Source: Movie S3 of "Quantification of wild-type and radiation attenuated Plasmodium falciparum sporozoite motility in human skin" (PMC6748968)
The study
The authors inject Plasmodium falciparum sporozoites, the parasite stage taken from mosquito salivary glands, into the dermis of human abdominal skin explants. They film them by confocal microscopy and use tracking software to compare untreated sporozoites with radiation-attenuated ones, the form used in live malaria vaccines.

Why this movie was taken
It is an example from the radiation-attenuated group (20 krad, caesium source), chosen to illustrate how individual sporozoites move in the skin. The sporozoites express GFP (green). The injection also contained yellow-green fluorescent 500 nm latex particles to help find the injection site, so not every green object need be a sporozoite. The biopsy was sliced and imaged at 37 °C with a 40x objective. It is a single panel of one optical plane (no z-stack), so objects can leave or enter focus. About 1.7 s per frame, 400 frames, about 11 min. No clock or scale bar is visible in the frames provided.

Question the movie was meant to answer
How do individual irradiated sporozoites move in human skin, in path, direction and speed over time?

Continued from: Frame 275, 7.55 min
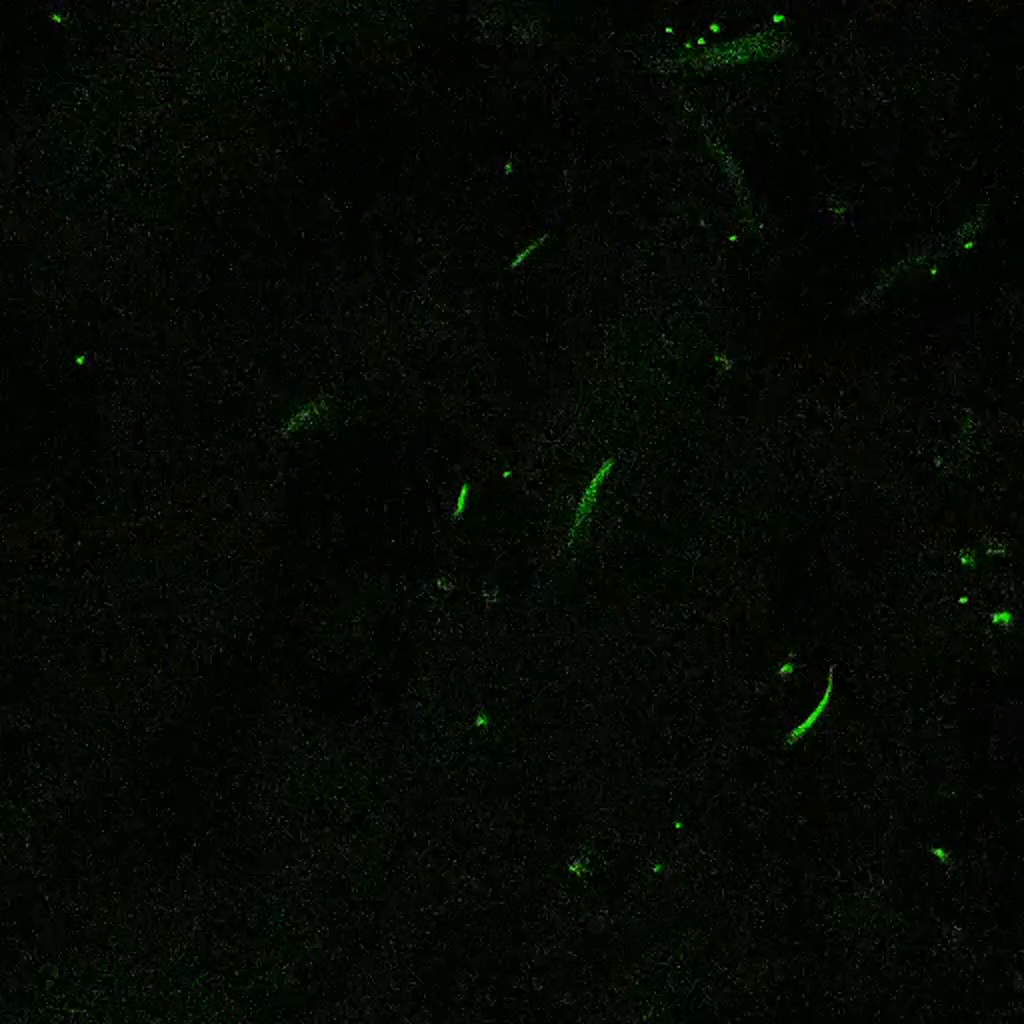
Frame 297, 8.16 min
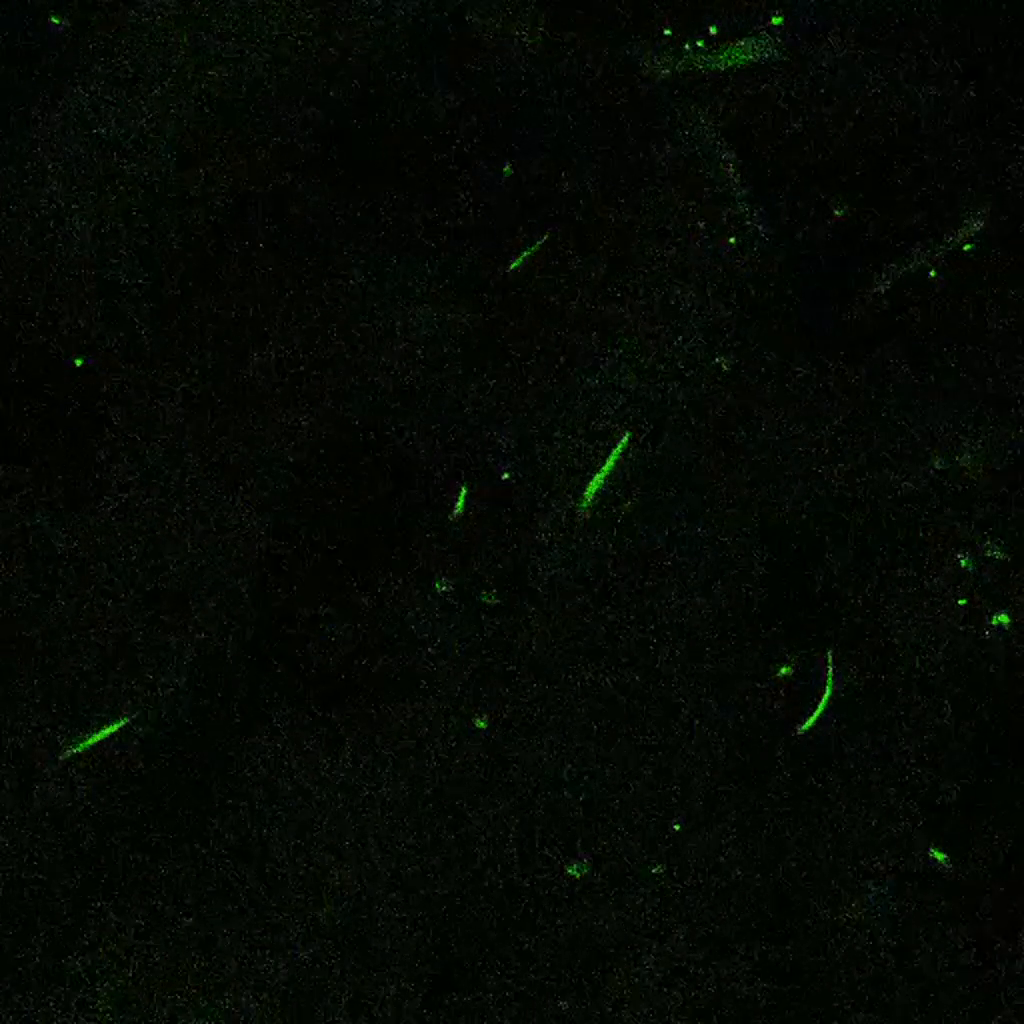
Irradiation has left this parasite able to sustain a long, fast glide: the blur left of the short rod at 7.55 min now shows itself to be a moving sporozoite. It sharpens and swings downward by 7.75, shrinks and dims at 7.86, is lost at 7.97, then reappears faintly along the same course and sharply at 8.16. If this is one cell about 10 µm long, it covers over four body lengths at about 1.2 µm/s, near known gliding speeds; the apparent slowing at 7.86 is probably a dive. Turning one way and then the other while crossing the plane would fit a corkscrew path, which a curved, chiral cell may follow in a three-dimensional matrix, though fibres could also steer it.

The crescent makes a second advance: it slides up its arc by about 0.4 body length between 7.55 and 7.85 min, then holds, reaching the place it occupied at 6.2-6.7 and regaining the same stronger curve. Its motor is therefore still working after the earlier retreat, over the same stretch of path. The straight sporozoite idles until 8.05, then springs forward about a third of its length by 8.2, becoming straight and sharp as it returns to the plane. The short rod stays fixed.

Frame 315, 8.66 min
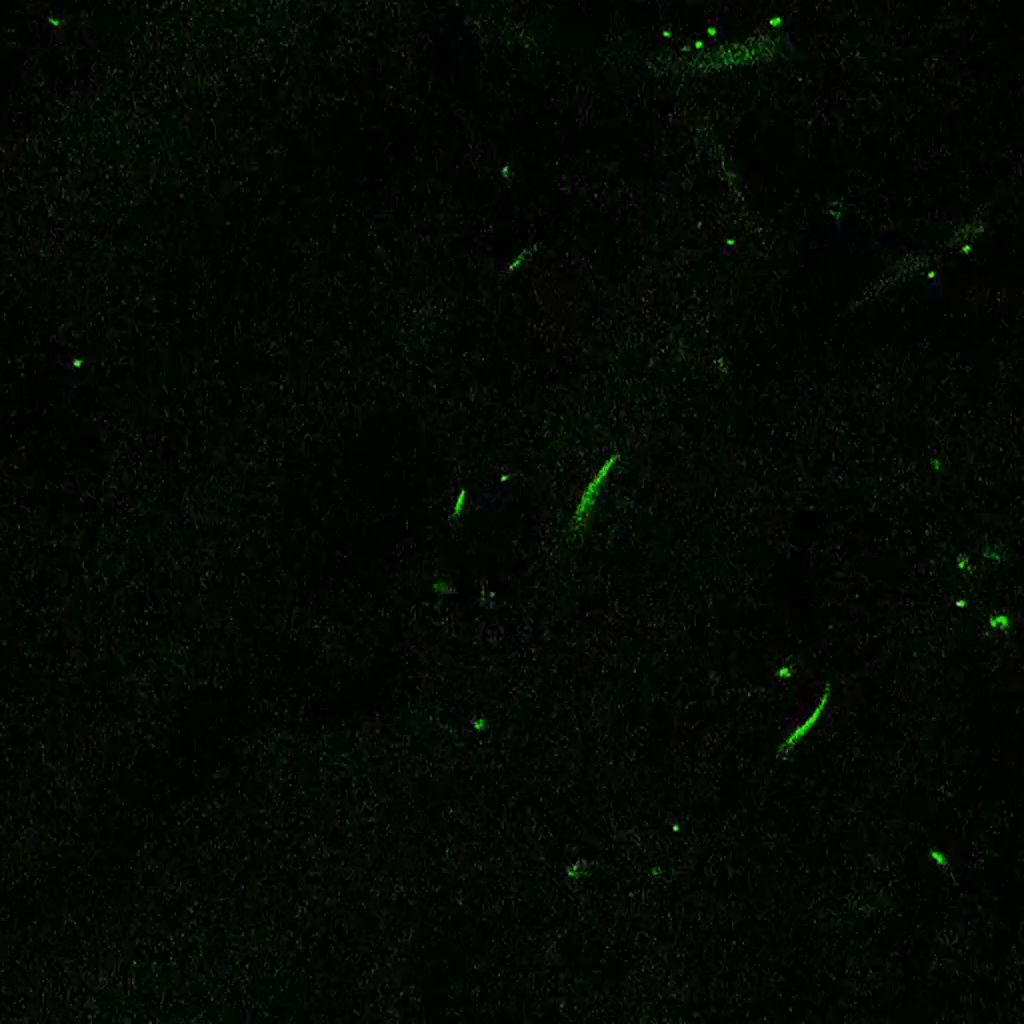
Irradiation has left the fast glider's motor running without a stall: it keeps its straight course and sharpness, covers about 0.8 body length between 8.16 and 8.24 min (roughly 1.5 µm/s if it is 10 µm long), and leaves at the left edge at a similar pace by 8.33.

A second glider, apparently one cell, surfaces below the right-hand fibre at 8.24, swings upright, dims, then tilts toward the fibre and brightens by 8.49 before fading. It covers about 1.5 body lengths, starting slowly and reaching about 1 µm/s, so it turns as it weaves through the plane. Farther right, a dim parasite that had been resting glides up about a body length between 8.3 and 8.6 min and fades, apparently retracing the course by which it arrived.

The crescent reverses again: it slides back down its arc by about 0.4 body length, mostly between 8.2 and 8.5 min, to where it rested at 7.0-7.5, and flattens as it goes, so probably it is being bent by the matrix or tilting. The straight cell holds until 8.49, then reverses by a quarter length as its lower end defocuses. The upper parasite's far end fades while its near end stays put, suggesting a tilt. The short rod remains fixed.

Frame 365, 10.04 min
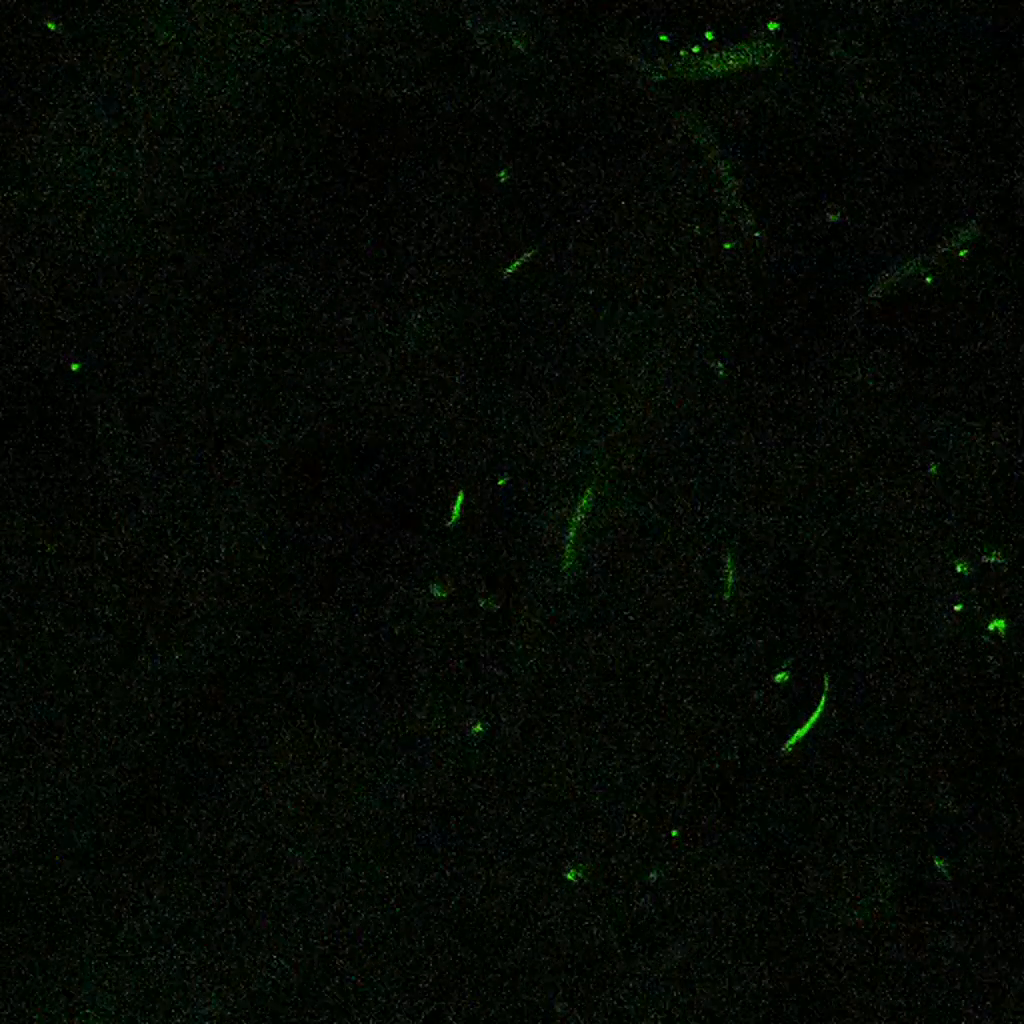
The crescent makes a third excursion like its last two: it slides up its arc by about 0.4 body length between 8.95 and 9.26 min, holds until 9.57, then slides back almost to its starting place by 9.75, at roughly 0.3 µm/s if it is 10 µm long. Advances have begun near 6.05, 7.55 and 9.0 min, each covering much the same stretch and each undone. Its curvature returns as it climbs and is lost as it retreats, so its flattening probably reflects its position in a bent or confining stretch of matrix. This resembles the "pendulum" movement of sporozoites that cannot shed the adhesin TRAP normally, which travel about a third of a circle and return (PMC3406075). Incomplete adhesion release, elastic recoil or reversing actin flow could each produce it.

The straight sporozoite slips back, returns by 9.05, holds until 9.3, then retreats about half its length by 10.04: a quick slip at 9.4, then a slow slide, dimming as it leaves focus. The spots move too little to explain either motion.

A dim, upright sporozoite appears between these two cells at about 9.95 min, probably rising into the plane. The short rod stays fixed but looks slightly longer, perhaps from a small tilt.

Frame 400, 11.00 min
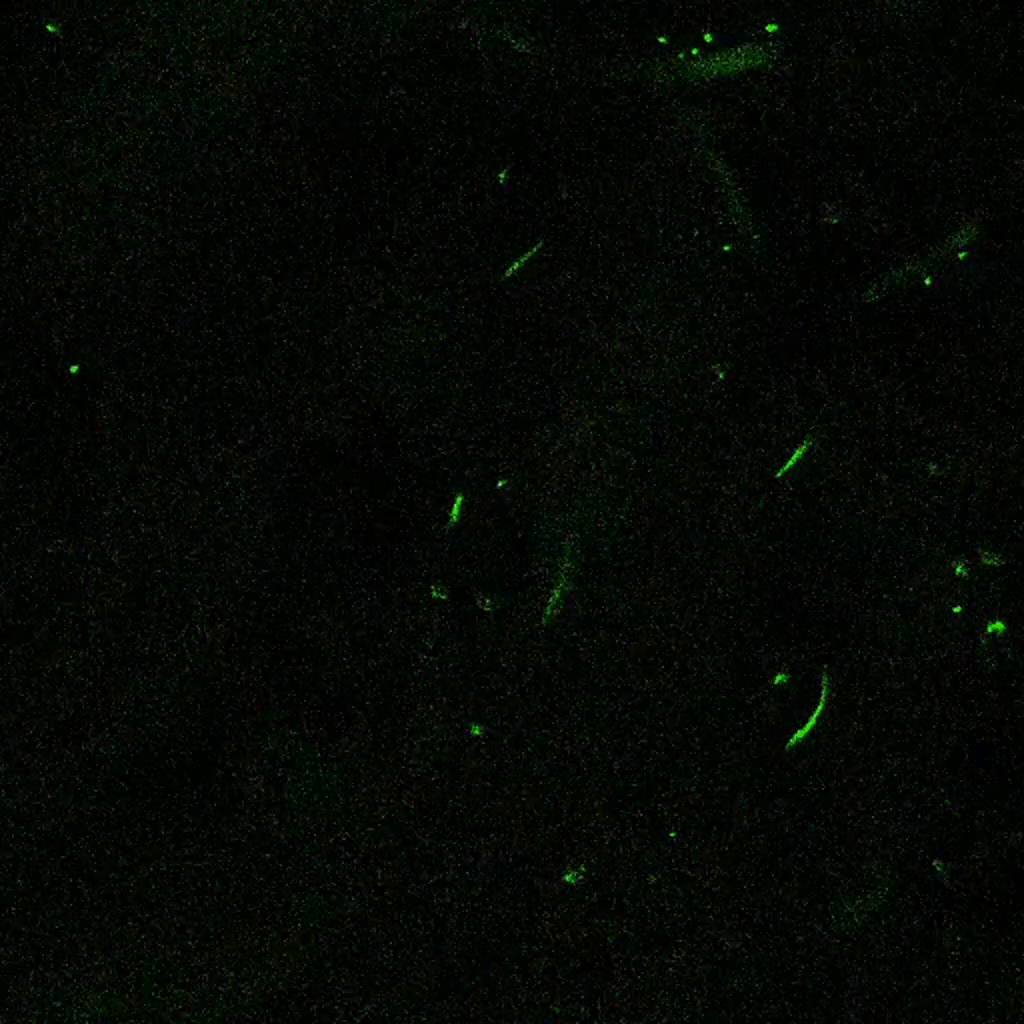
A turning glider joins the oscillating cells: the dim sporozoite that surfaced between them at about 10 min creeps up about half a body length by 10.53, still blurred, then swings about 45° toward the right-hand fibre as it sharpens. It advances at about 0.5 µm/s until 10.83 if it is 10 µm long, slower than most of the earlier gliders, then slows. By 11.00 its leading end dims while its rear still moves forward, probably a dive out of the plane.

The straight sporozoite slips back about 0.4-0.5 body length by 10.25, returns by 10.53, then retreats roughly 0.6-0.7 of a length by 11.00. It stays on the line of its track but now lies beyond the stretch it used before. The crescent slips slowly back until about 10.7 and then begins to climb again, curving more as it does.  The short rod stays fixed.

Over these 11 minutes, irradiated cells have glided, oscillated or stayed put, so motor function survives in some. Without untreated cells, the stalls cannot be attributed to irradiation.

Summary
*P. falciparum* sporozoites move by gliding. In other work, an actin-myosin motor beneath the membrane pulls surface adhesins rearward, and travel depends on those adhesions both gripping and letting go. In this skin, irradiated cells showed three behaviours.

- Gliding: some cells crossed the plane at about 0.7-1.5 µm/s, assuming a 10 µm body. The longest followed without a break ran nearly four body lengths at 5.1-5.7 min and nearly five at 6.1-7.2; another ran over four at 7.55-8.33 if it is one cell. A slower one turned and advanced at 10.5-11.0 min.
- Reversing: the straight cell slid to and fro along one track throughout. After allowing for tissue drift, its strokes add up to about two body lengths of net displacement, over half of it after 8.16 min. The crescent crept back by 4-5 min, then made three similar excursions up its arc (6.0-6.2, 7.55-7.85 and 8.95-9.26) and slid back after each (by 6.95, 8.6 and 9.75). The straight cell's companion and the dim upper parasite also reversed.
- Staying put: the short rod moved only with the drift.

Probably the motor works in all moving cells. Adhesion turnover, matrix contact or the direction of actin flow may decide whether they travel.

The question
The movie answers this partly. Irradiated sporozoites move intermittently and very unequally. Gliders follow long courses with turns, as does the curved cell that makes a U-turn at 3.2-3.6 min. The straight cell alternates holds with strokes of about 0.25-0.45 µm/s and reverses repeatedly (1.0, 3.05, 3.7, 6.0, 7.2, 8.5, 9.05, 10.25, 10.55). The crescent's strokes have similar speeds. Speeds rest on an assumed body length, and without an apical marker we cannot say which strokes are truly forward. With one optical plane, climbs and dives are lost, gliders can be confused with one another (3.3-4.1 min), and stationary cells are the easiest to follow. Without untreated cells, the movie cannot show what irradiation changed.

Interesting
1. The straight cell's oscillation is biased, whereas the crescent repeats one excursion, starting about every 1.5 min, and nets to nearly zero. Sporozoites with uncleavable TRAP make similar pendulum movements (PMC3406075), and modelling in related parasites links back-and-forth gliding to actin that recirculates instead of flowing rearward (PMC11631758). Elastic recoil is a third possibility. I am sure of the displacements and unsure of the cause. Drift-corrected volumetric tracking, with a motor inhibitor such as cytochalasin D, would separate active strokes from recoil.

2. The crescent's shape goes with its position: flatter lower on its arc (about 40° of turning at 7.2 and 8.8 min), more curved higher up (about 65-70° at 6.3, 8.0 and 9.4), in all three excursions. The matrix may be bending the cell, but tilt could mimic this, so my confidence is moderate. Three-dimensional imaging with second-harmonic collagen signal would test it.

3. The 7.55-8.33 glider swings one way, then the other, while fading and returning, which could be a corkscrew path from a chiral cell. My confidence is low, because fibres could steer it. Fast z-stacks in skin and in a uniform gel would show whether handedness is consistent.

